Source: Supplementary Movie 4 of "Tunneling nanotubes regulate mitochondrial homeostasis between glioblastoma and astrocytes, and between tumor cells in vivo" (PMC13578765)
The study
The authors use live imaging to study tunneling nanotubes (TNTs), thin membranous bridges between cells, and mitochondria in glioblastoma cells, in co-cultures with astrocytes, and in mouse tongue tumours.

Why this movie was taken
It is part of the basic description of TNTs in the human glioblastoma line U251. Two separately labelled U251 populations were grown together in 2D culture. Donor cells express LifeAct-BFP2 (actin, shown cyan) and mitoGFP (mitochondria, green). Acceptor cells express LifeAct-670 (actin, magenta) and were given no mitochondrial marker. Using two actin colours shows which population each cell and each protrusion belongs to. Left panel: merged fluorescence; right panel: transmitted light of the same field. Live 2D imaging in this study was by spinning-disk confocal microscopy. Frames are 5 min apart; the printed clock (read as h:min) runs from 00:00 to 01:20, although the legend gives 1 h 10 min in total. Scale bar 10 µm.

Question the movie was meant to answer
How are cells of the two populations connected, if at all, and where is the donor mitochondrial marker found over time?

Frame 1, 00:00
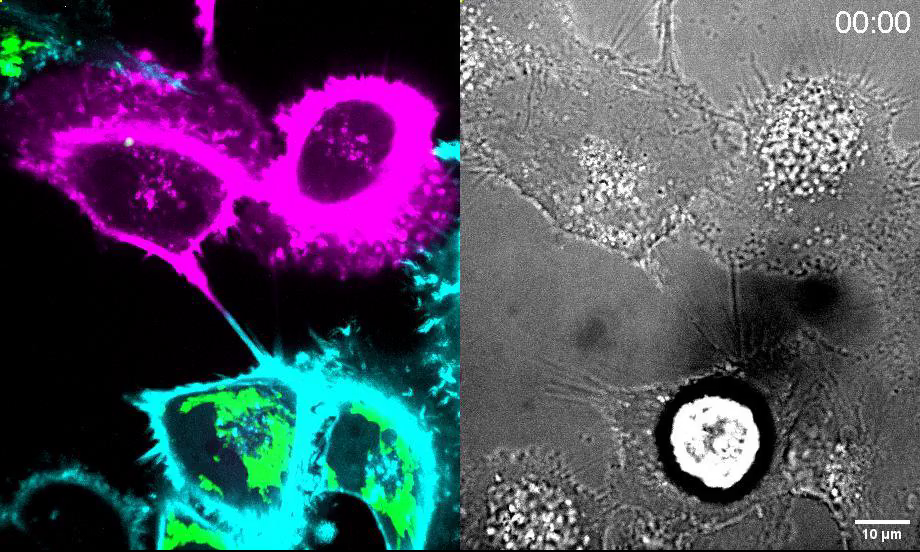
Two populations of U251 glioblastoma cells are already linked by a thin actin-containing bridge. An acceptor cell sends out a tapering LifeAct-670 protrusion, which continues as a LifeAct-BFP2 strand rooted in the donor cells. Each side therefore appears to contribute its own actin, with a sharp switch partway along. That fits two protrusions meeting end to end, rather than one cell reaching all the way across. The image cannot tell whether their membranes have fused or merely adhere.

The populations also touch without a bridge. On the first acceptor's opposite margin, another donor lays a LifeAct-BFP2 process over the acceptor's edge, so this cell has two possible donor partners.

From other work, TNTs contain actin, hover above the substrate and, when open-ended, can pass organelles [PMC13237313]; filopodia are not thought to transfer cargo [PMC5180355]. The bridge is hard to follow in transmitted light, where substrate-level fibres are clear, so it is probably suspended.

Most donor mitochondria, reported by mitoGFP, are packed around the nuclei, and none is evident in the bridge; one faint speck lies in the overlying donor process. A pale, mitoGFP-positive spot about 1.4 µm wide already sits inside the connected acceptor. It could come from earlier transfer or taken-up debris, or be an autofluorescent vesicle; its origin predates the movie. The test is whether mitoGFP enters a contact and reaches the acceptor cytoplasm.

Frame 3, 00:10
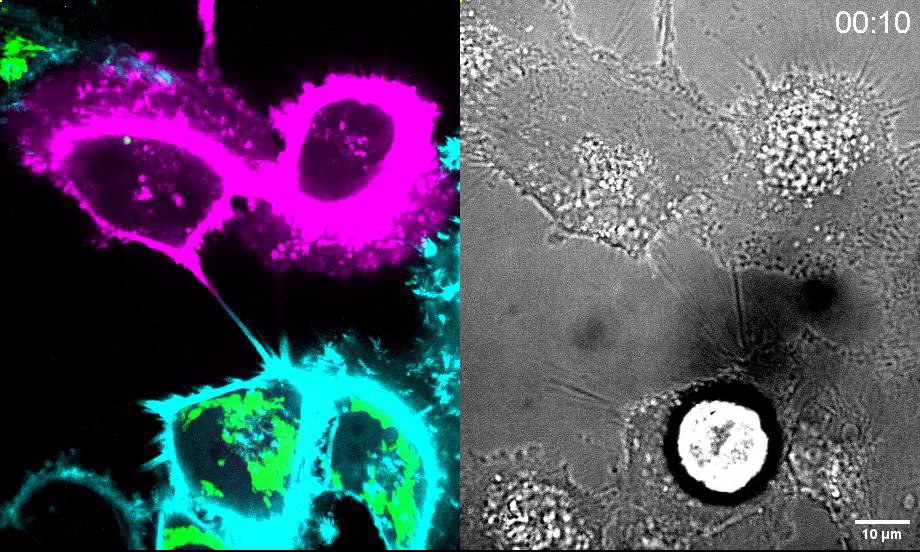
The acceptor and donor cells stay linked while actin along the bridge is remodelled. LifeAct-670 retreats by a few micrometres toward the acceptor, LifeAct-BFP2 now reaches further up the strand, and the middle is thinner and dimmer. The switch is also more gradual, so the two actin sets probably overlap there rather than meeting strictly end to end. Bundle turnover, sliding or stretching could each explain this, since the donor cell shifts slightly away; it does not prove fusion.

Beside the bridge's root, the donor strengthens a second actin spike. It lines up with a very faint LifeAct-670 thread from the neighbouring acceptor, already present at the start, so a second link is possible.

Fine lines now show along the first bridge's path in transmitted light, which weakens the earlier argument that it is suspended.

MitoGFP remains around the donor nuclei, with none evident in the bridge. The acceptor's pale spot barely moves, so this interval shows no transfer.

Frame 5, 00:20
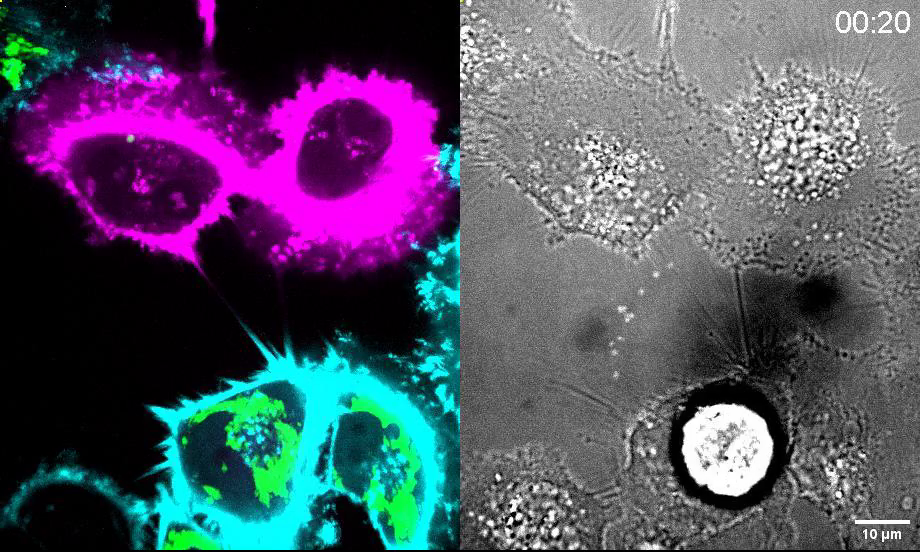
The first bridge is losing F-actin or thinning below what the microscope captures, but it has not visibly broken. The acceptor's LifeAct-670 cone shrinks back toward its base over both five-minute steps while the donor's LifeAct-BFP2 strand recedes the other way, so about 16 µm of the path now lacks bright actin; only a faint thread spans it. Both cells are also shifting slowly apart. Actin disassembly or stretching could each contribute. Bleaching is unlikely, because the dim LifeAct signal inside both cell types holds steady.

The second link is now more convincing: by 00:15 the donor's spike had grown to align with the faint LifeAct-670 thread from the neighbouring acceptor, and it is still in place, slightly shorter. Its path matches a straight fibre already clear in transmitted light, so it could be a substrate-attached filopodium or retraction fibre.

On that acceptor's flank, a neighbouring donor makes closer contact. Its actin-rich edge abutted the acceptor already, but by 00:15 the two LifeAct signals overlap over a clearly larger area, probably because short protrusions interdigitate.

The fine transmitted-light lines near the acceptor end of the first bridge have faded, leaving its height unresolved. Donor mitochondria stay perinuclear and none enters either link. The acceptor's pale spot shows no approach from the bridge; it moves only with its cell.

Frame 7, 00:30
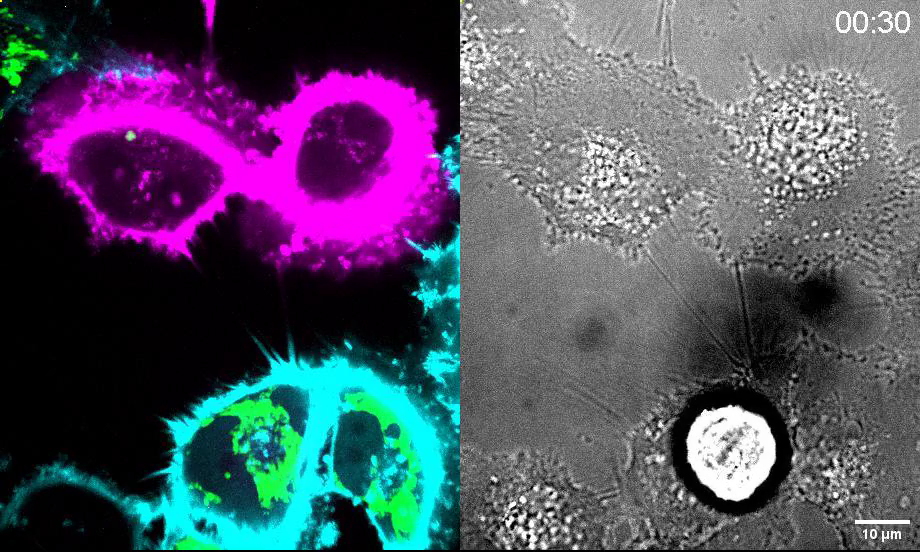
The first link has lost most of its detectable F-actin but apparently not its physical continuity. LifeAct-670 shrinks to a short stub at the acceptor, the LifeAct-BFP2 strand dims and shortens toward the donor, and about 23 µm of the path lacks bright actin. Yet transmitted light shows a sharp, straight fibre along the same path from 00:25 onward. Actin may be disassembling or being drawn back inside a persisting membrane tether while the two cells pull slowly apart. The second fibre and the cells' granules do not sharpen at the same moment, so a local change, such as the tether tightening or settling into the focal plane, explains its appearance better than a refocus of the whole field. Lying near the second link's sharp fibre, it may be a substrate-level retraction fibre, without excluding a TNT.

The second link persists as a LifeAct-BFP2 spike aligned with a faint LifeAct-670 thread, which is at its clearest at 00:25–00:30. Farther along the second acceptor's margin, a neighbouring donor extends a new actin spike to its edge, and the same acceptor's flank contact persists, so contacts are still being made as others weaken.

Donor mitochondria stay mainly perinuclear. The acceptor's pale spot looks slightly larger, but no mitoGFP is seen travelling toward it, so this is not evidence of new transfer.

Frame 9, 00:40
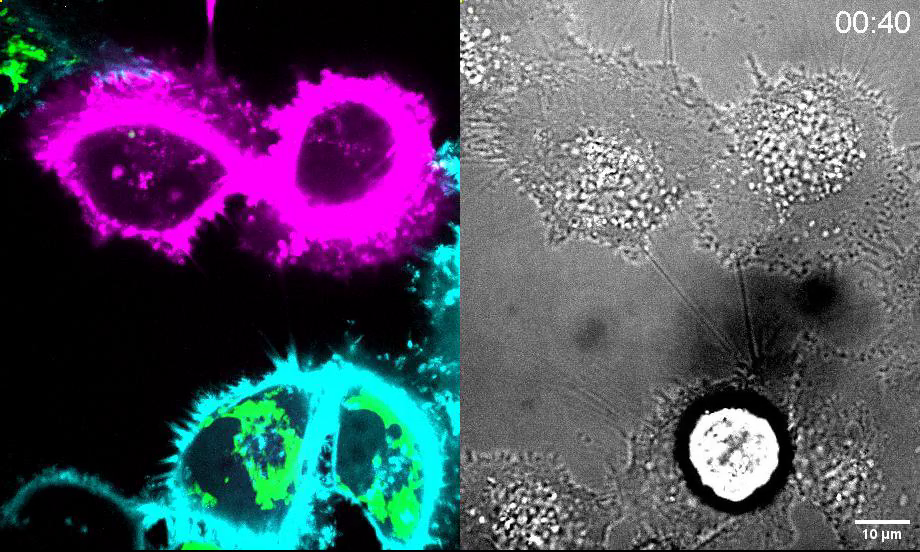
The second link now begins to lose detectable F-actin as well, while the first loses its last traces in the gap and both physical tracks survive. The donor's two LifeAct-BFP2 spikes dim and shorten, mostly at their tips, and the second acceptor's LifeAct-670 thread fades to about half its strength at 00:30, yet transmitted light still shows two straight fibres spanning the gap. Actin may be depolymerizing or retracting within persisting membrane tethers. The pale spot also dims, so a small change in its height or in focus is possible, but the granules give no clear sign of refocusing over the last step. General loss of donor signal is unlikely, because the dim LifeAct-BFP2 signal inside the donors is steady and their cortex bristles with short actin spikes.

The neighbouring donor's spike toward the second acceptor's lower margin weakens by 00:35 and is no longer distinct at 00:40, so that contact was transient, like an exploratory filopodium. On the acceptor's flank the same population holds on: the area where both LifeAct signals overlap grows again.

Donor mitochondria remain mainly perinuclear, with no mitoGFP seen in either link. The pale spot's earlier enlargement has reversed, so it did not signal mitochondrial gain.

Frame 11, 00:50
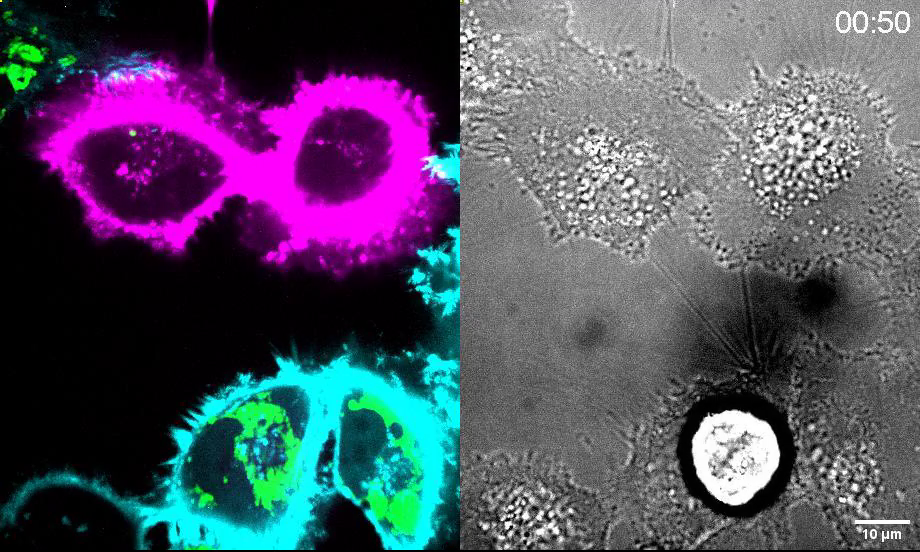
Contact between the populations is now building along broad cell edges while the two thin links fade. On the first acceptor's opposite margin, the overlying donor's LifeAct-BFP2 filaments and the acceptor's own actin overlap over a wider, much brighter zone by 00:45, in comb-like strips that suggest interdigitating protrusions. On the second acceptor's flank, the neighbouring donor pushes a jagged, actin-rich edge against an existing contact, and strong overlap more than doubles by 00:45 and persists. Neither is a TNT, and overlap does not show fusion.

The two links lose nearly all the actin still detectable in the gap. The acceptors' stub and faint LifeAct-670 thread fade into background and the donor's LifeAct-BFP2 spikes shrink to short stubs, while both fibres still span the gap in transmitted light. Continued depolymerization or retraction inside membrane tethers fits.

Donor mitochondria stay mainly perinuclear and none appears in either link. In the donor beside the first acceptor, mitoGFP-positive bodies do extend toward the contact, but none is resolved crossing it. The pale spot has brightened again without any visible delivery. By 00:50 a second, dim speck with signal in the BFP2 channel lies about 4 µm from it inside the same acceptor; its origin is not seen.

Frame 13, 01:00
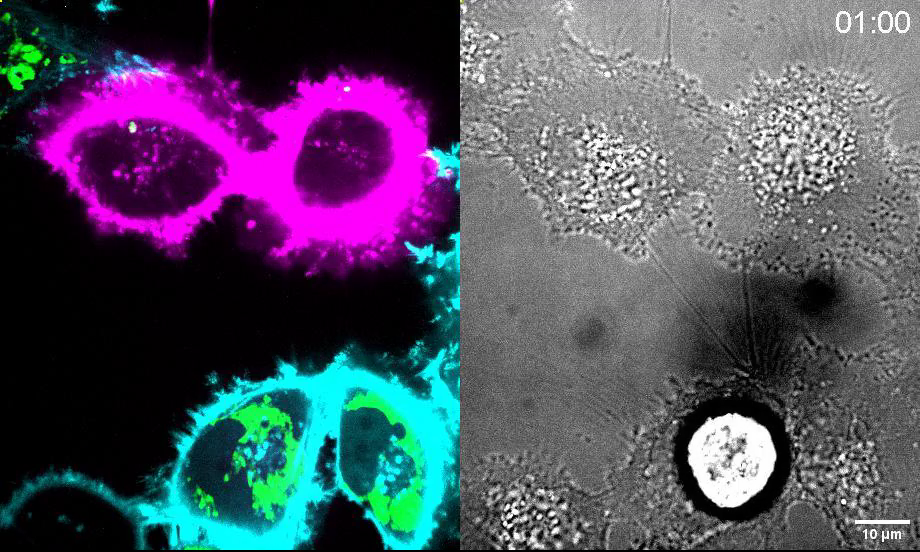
Acceptor cells now show more donor-channel signal, but still without any visible passage through the links. The first acceptor's mitoGFP-positive spot enlarges and brightens by 00:55. A second small spot becomes clear at 00:55 near the second acceptor's far edge, facing away from the donors across the gap; a barely detectable trace lay there at 00:50, so it probably rose into the focal plane or brightened in place rather than travelling along the cell.

Both look pale because mitoGFP-channel signal coincides with LifeAct-670. The first shows no BFP2-channel excess, so it could be mitochondrial material alone in an actin-labelled cytoplasm or vesicle; the second lies in cortex too bright to judge. Autofluorescent vesicles remain possible. The separate speck about 4 µm from the first spot does carry BFP2-channel signal, strongest at 00:55, so a fragment of donor material taken up by the acceptor is one explanation for it.

The donor's remaining LifeAct-BFP2 spikes shrink further while both fibres still span the gap in transmitted light. Broad overlap with a donor persists on the first acceptor's opposite margin but weakens on the second's flank. The neighbouring donor pushes a short, jagged protrusion toward the second acceptor's lower margin, so contact-seeking continues there. Donor mitochondria stay mainly perinuclear around vesicle-like puncta.

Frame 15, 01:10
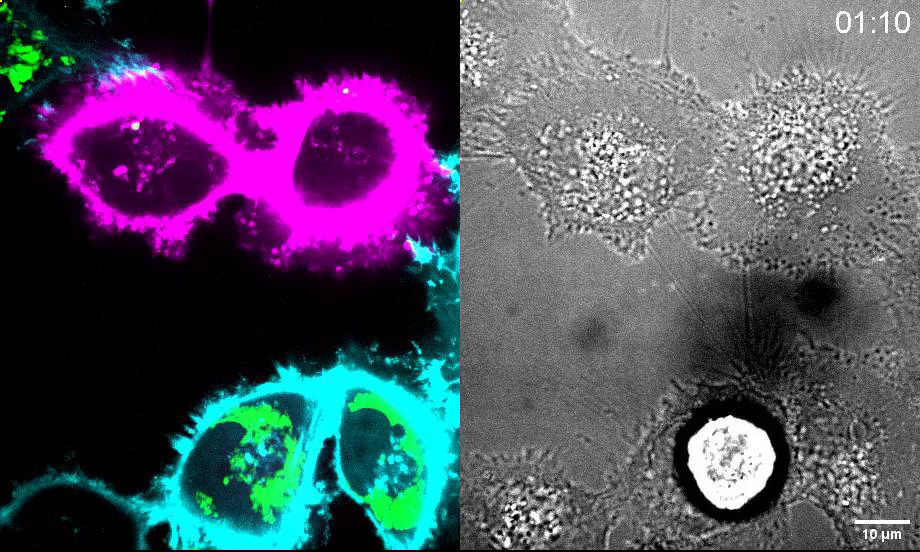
The neighbouring donor now makes a second contact with the second acceptor. Its actin-rich protrusion branches by 01:05, and by 01:10 its tip meets the acceptor's lower margin, where the two LifeAct signals overlap in a small patch. The acceptor's margin fills in toward the same place, so both cells probably contribute. This is short, ruffle-like contact rather than a TNT, and overlap does not show fusion. The earlier flank contact weakens over the same interval, whereas broad donor overlap on the first acceptor's opposite margin stays high. Small LifeAct-670 rings and puncta along the second acceptor's margin could be macropinosomes or small blebs.

The two older links show no recovery of actin, although their fibres remain faintly traceable across the gap. On the first acceptor's opposite side, a thick LifeAct-670 process has also drained: about 3 µm wide at 00:00, it lost actin from the acceptor outward and is nearly gone by 01:10, while a thin fibre persists. Actin loss is therefore not specific to donor-facing links. Because it progressed along the process and nearby actin contacts stay sharp, retraction fibres ageing as the cell withdraws fit better than a shared focus change.

The first acceptor's pale spot becomes smaller again and the second's stays put, arguing against progressive delivery. Donor mitochondria remain mainly perinuclear, with none in the links.

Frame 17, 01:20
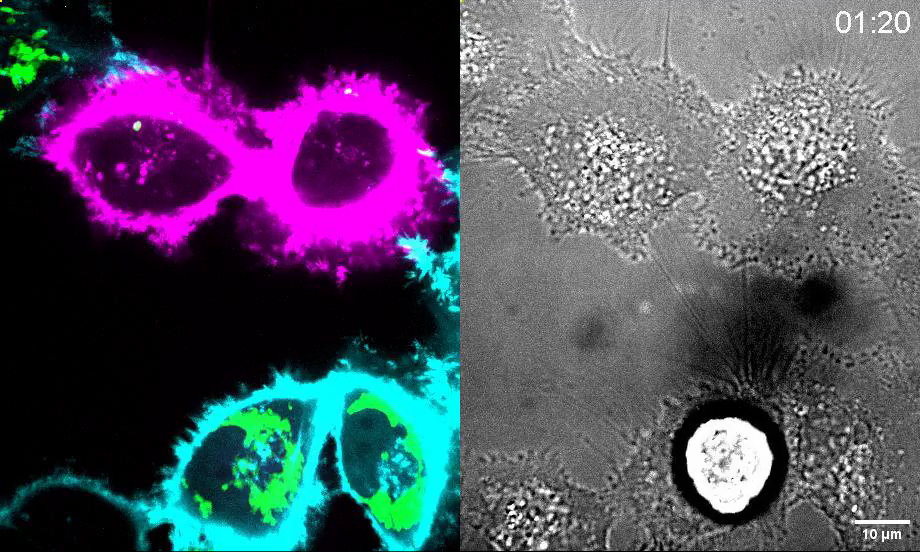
The neighbouring donor spends this interval reinforcing its new contact with the second acceptor's lower margin. By 01:15 its protrusion is a dense LifeAct-BFP2 tuft that overlaps LifeAct-670 along its edges. By 01:20 it has spread into a spiky fan, and the strongest overlap has shrunk by about a third and shifted to its tip. This is probably rapid actin polymerization into filopodia-like spikes, with a contact that shifts rather than fuses. A short spike carrying both LifeAct signals also appears on the same acceptor's flank at 01:20. Farther along the lower margin, the acceptor raises its own small spiky tuft into the gap, so both populations are still probing.

The two older links regain no detectable actin. The first's fibre remains traceable in transmitted light, while the second's has become very faint. An actin-poor tether or retraction fibre fits; cytoplasmic continuity remains untested.

The second acceptor's mitoGFP-positive spot gains a smaller companion, clear at 01:15 and about 1.5 µm away. It could be a fragment or a vesicle entering focus. The first acceptor's spot keeps to its place in the cell, and its balance of mitoGFP-channel to LifeAct-670 signal stays within its earlier range. Donor mitochondria remain mainly perinuclear. Overall, the movie shows dynamic contacts between the populations, but no mitochondrion seen crossing; the acceptor spots' origin remains unresolved.

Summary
U251 cells connect through actin-based protrusions that both populations build. At 00:00 an acceptor's LifeAct-670 protrusion continues as a donor's LifeAct-BFP2 strand, with a sharp actin switch. By 00:10 the switch blurs, and by 00:20 a second donor spike lines up with a faint thread from another acceptor. Actin then drains from both links: about 23 µm of the first lacks bright actin by 00:30, and the second fades from 00:35 to about 01:00. Meanwhile the connected cells shift several micrometres apart. Straight fibres still span the gap in transmitted light, the first remaining clearly traceable at 01:20. Depolymerization or retraction within membrane tethers, or retraction fibres left by withdrawing cells, could explain this. A thick LifeAct-670 process on the first acceptor's opposite side drains too, from the acceptor outward.

Broad contacts last longer. A donor overlies the first acceptor's opposite margin from 00:00, with overlap strengthening from 00:45. A neighbouring donor overlaps the second acceptor's flank from about 00:15, most strongly at 00:45, and reaches its lower margin by 01:10.

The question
Partly answered. At 00:00–00:20 the populations are joined by a thin link carrying both actins in series, which supports a contribution from each cell. A second link is probable at 00:20, and broad edge contacts offer other routes. Whether the thin links are suspended or open-ended is not shown, so calling them functional TNTs goes beyond these frames.

MitoGFP is found mainly around donor nuclei, with smaller bodies reaching toward the contact on the first acceptor's opposite side; none is seen crossing. The movie's legend describes a mitoGFP-positive punctum in an acceptor, and the first acceptor holds one from 00:00, moving with its cell. The second shows one clearly from 00:55 and a smaller companion at 01:15. Earlier transfer is possible, but this movie neither shows transfer nor excludes it between frames or out of focus.

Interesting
1. The links lose LifeAct signal while their fibres persist (00:20–01:20). They may mature into actin-poor tethers that carry less cargo. Bleaching is unlikely, because dim LifeAct inside the cells holds steady, and a TNT in the study's Movie 3 keeps its LifeAct for about 7 h. A small focus change remains possible. Fast z-stacks with a membrane dye would test this, and photoactivating a cytosolic protein in one cell would test continuity.

2. The acceptors' spots combine mitoGFP-channel and LifeAct-670 signal. The first shows no BFP2-channel excess; the second lies in cortex too bright to judge. They could be donor mitochondria, mitochondrial debris in endolysosomes or autofluorescent lipofuscin. A different speck in the first acceptor (00:50–01:00) does show BFP2-channel signal, as engulfed donor material might. I have low confidence in any one. Acceptor-only cultures, spectral imaging, and TOM20 and LAMP1 staining would discriminate.

3. A rounded, highly refractile body overlies the donors throughout and shifts a few micrometres as their edge withdraws. It could be a dying or mitotic cell, unlabelled or out of the fluorescence plane, attached to them. Its presence is certain, its identity a guess. A full z-stack with DNA and viability dyes would identify it, and comparing many fields would test whether such cells affect link formation.

